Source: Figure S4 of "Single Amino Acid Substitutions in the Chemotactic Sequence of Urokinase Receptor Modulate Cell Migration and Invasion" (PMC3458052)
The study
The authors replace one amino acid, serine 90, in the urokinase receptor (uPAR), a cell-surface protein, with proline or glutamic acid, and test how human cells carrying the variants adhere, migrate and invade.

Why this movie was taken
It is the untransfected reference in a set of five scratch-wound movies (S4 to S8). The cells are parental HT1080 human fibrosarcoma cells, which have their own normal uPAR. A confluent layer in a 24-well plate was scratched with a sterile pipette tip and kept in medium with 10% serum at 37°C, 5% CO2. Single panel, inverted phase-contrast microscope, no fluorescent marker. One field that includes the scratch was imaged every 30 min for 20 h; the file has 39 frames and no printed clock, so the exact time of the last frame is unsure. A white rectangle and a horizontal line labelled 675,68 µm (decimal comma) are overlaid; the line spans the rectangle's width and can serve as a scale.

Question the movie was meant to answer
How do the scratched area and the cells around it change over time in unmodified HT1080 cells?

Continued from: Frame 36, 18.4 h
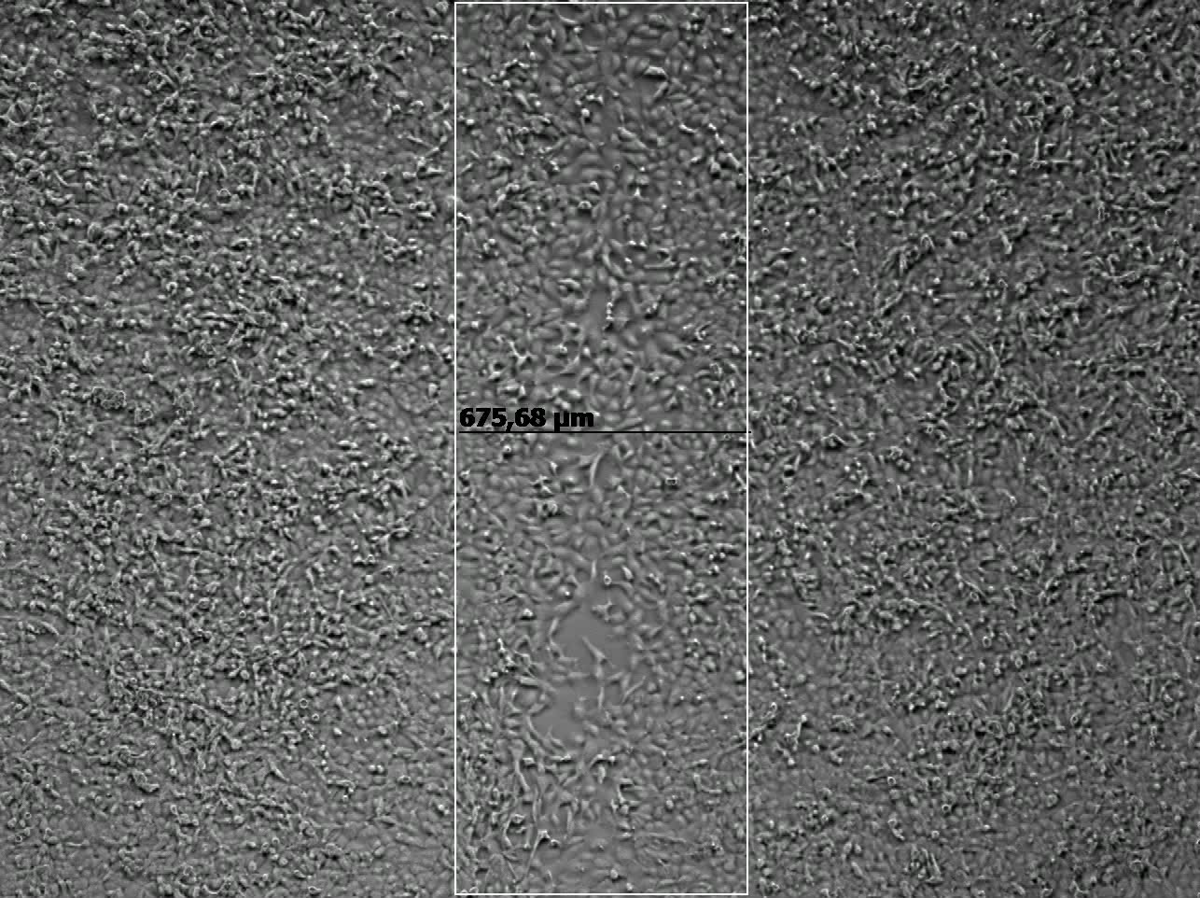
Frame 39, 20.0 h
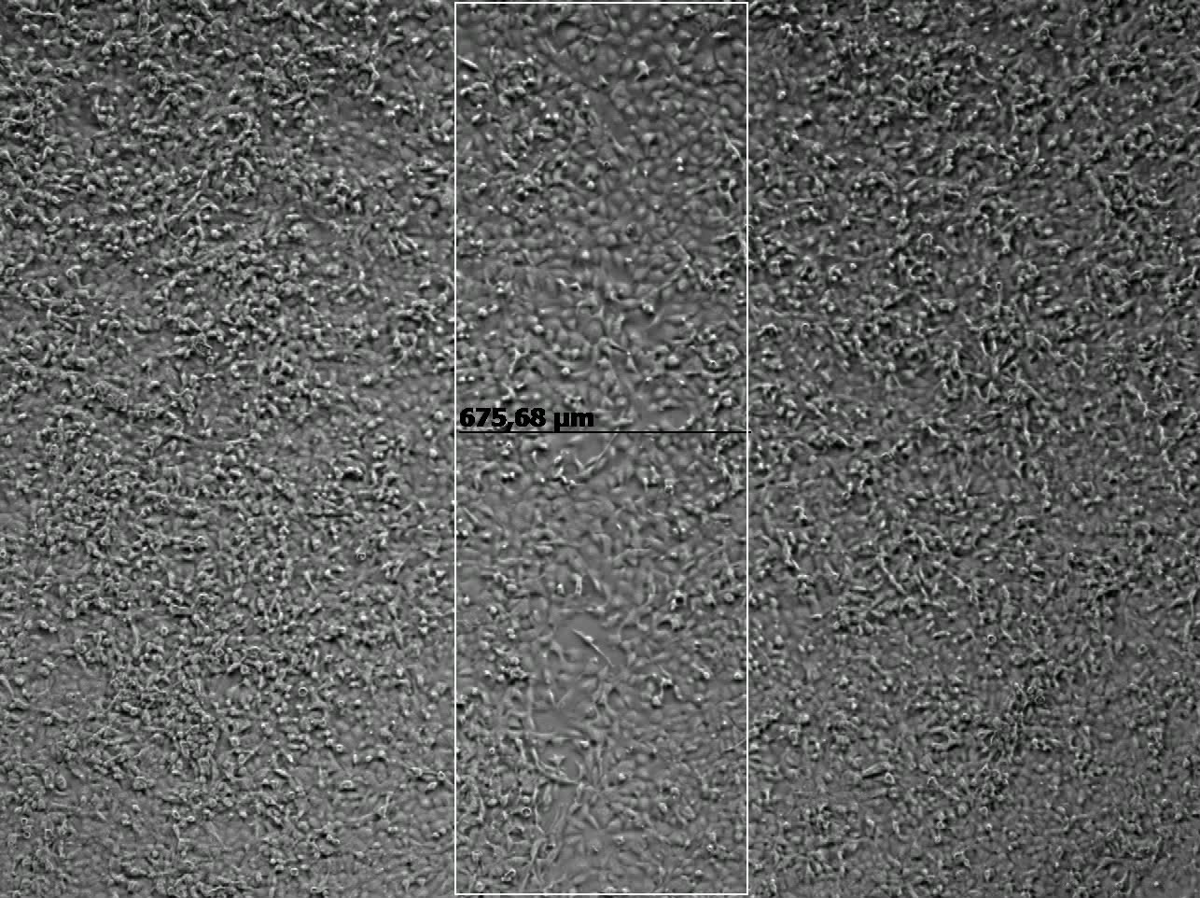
The HT1080 cells have almost finished covering the wound, and the last two spaces in its lower half are shrinking as cells crawl in. Cells reach in from the sides, leaving the upper space roughly 130 µm across and only small clefts below. The branched cell there narrows into an oblique spindle about 120 µm long that stretches across most of the space, its lower end among neighbours, so one elongated cell spans what neighbours have yet to fill. The cleft left from the bay is closed by about 19.5 h. The long spindle farther up tilts further, from nearly along the old gap to clearly oblique, so it is still motile in crowded surroundings; contact has not locked it in place.

The joined strip remains flatter and sparser than the flanking layers, where raised clusters of cells keep changing position. Its upper part is nevertheless packing into closely fitted polygonal cells, and bright close pairs within it at 20.0 h look like recent divisions. Confluence therefore does not stop movement, and restoring density lags behind cover. For the variants, this baseline is near-complete closure by about 20 h, probably driven mainly by loosely coordinated migration with some division in the gap. The size of the division share and uPAR's contribution cannot be separated out in this movie alone.

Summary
HT1080 cells close a scratch mainly by crawling into free space as loosely connected individuals, while some divide in the gap. In such cells, other work shows actin protrusion and integrin grip drive this, with uPAR supporting adhesion and signalling (PMC9045800); none of these molecules is visible here. Both margins advanced within the first hour, narrowing the gap from about 600 to 470 µm by 2.6 h, probably helped at first by unfolding of the crumpled edges. It reached about 355 µm at 5.3 h, 265 µm at 7.9 h, 180 µm at 10.5 h and 95 µm at 13.2 h. The pace per side eased from about 25 to 15-16 µm per hour, as the rims loosened into networks of elongated leaders and followers filled temporary holes. Opposite fronts touched by about 10.0-10.5 h and linked above the bay by 12.1 h. That link opened and reformed within an hour, and a crossing near the lower end let go before being remade. The upper wound was largely joined by 15.8 h, and two small lower spaces and a narrow cleft remained at 18.4 h. By 20.0 h cover was nearly complete, but the joined strip was still flatter and sparser than its flanks.

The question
The scratched area shrinks from both sides and is almost covered by about 20 h. Its cells change from compact margins (0.0 h) to loose, uneven fronts (5.3 and 10.5 h), then separate crossings and pockets (13.2 and 15.8 h), and finally a sparse, nearly continuous layer (20.0 h). The surrounding layer stays continuous while its cells rearrange, and bright, raised clusters become more prominent. The mock-transfected companion follows nearly the same curve (about 630, 370, 185 and 40 µm at 0, 5.3, 10.5 and 15.8 h), so the pace is not peculiar to this field. The movie only partly explains the mechanism: early speed points to migration and divisions are seen at the edge, but their share is unmeasured. uPAR's role requires comparison with the variants and perturbation.

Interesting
1. The flanks do not visibly thin, although the wound occupied roughly a fifth of the field. Division is one source: a cell in the bay rounds at 10.5 h, becomes two by 11.1 h, and both spread at the front by 12.1 h. Cell spreading, release of crowded cells or entry from outside the field could supply the rest. The observation is fairly sure, the balance open. Nuclear tracking, with and without a division blocker, would separate these.

2. A crossing above the bay opens at 12.6 h as one of its cells rounds up, then reforms by 13.2 h around a bright pair. A leader may let go to divide, after which its daughters rebuild the link. Confidence is moderate, from one case sampled every 30 min. Faster imaging with a chromatin marker would test it.

3. Upper regions join well before the lower pocket, although starting widths were similar. Chance leader placement could explain this, as could local substrate damage or residue; specks lay on the lower substrate from the start. The mock movie also closes its lower part last, but its gap began wider there, and in the S90P movie the lower part closes first, so no fixed position effect is evident. The uneven closure is clear, the cause a guess. Replicate fields and a barrier-made gap without scraping would test it.

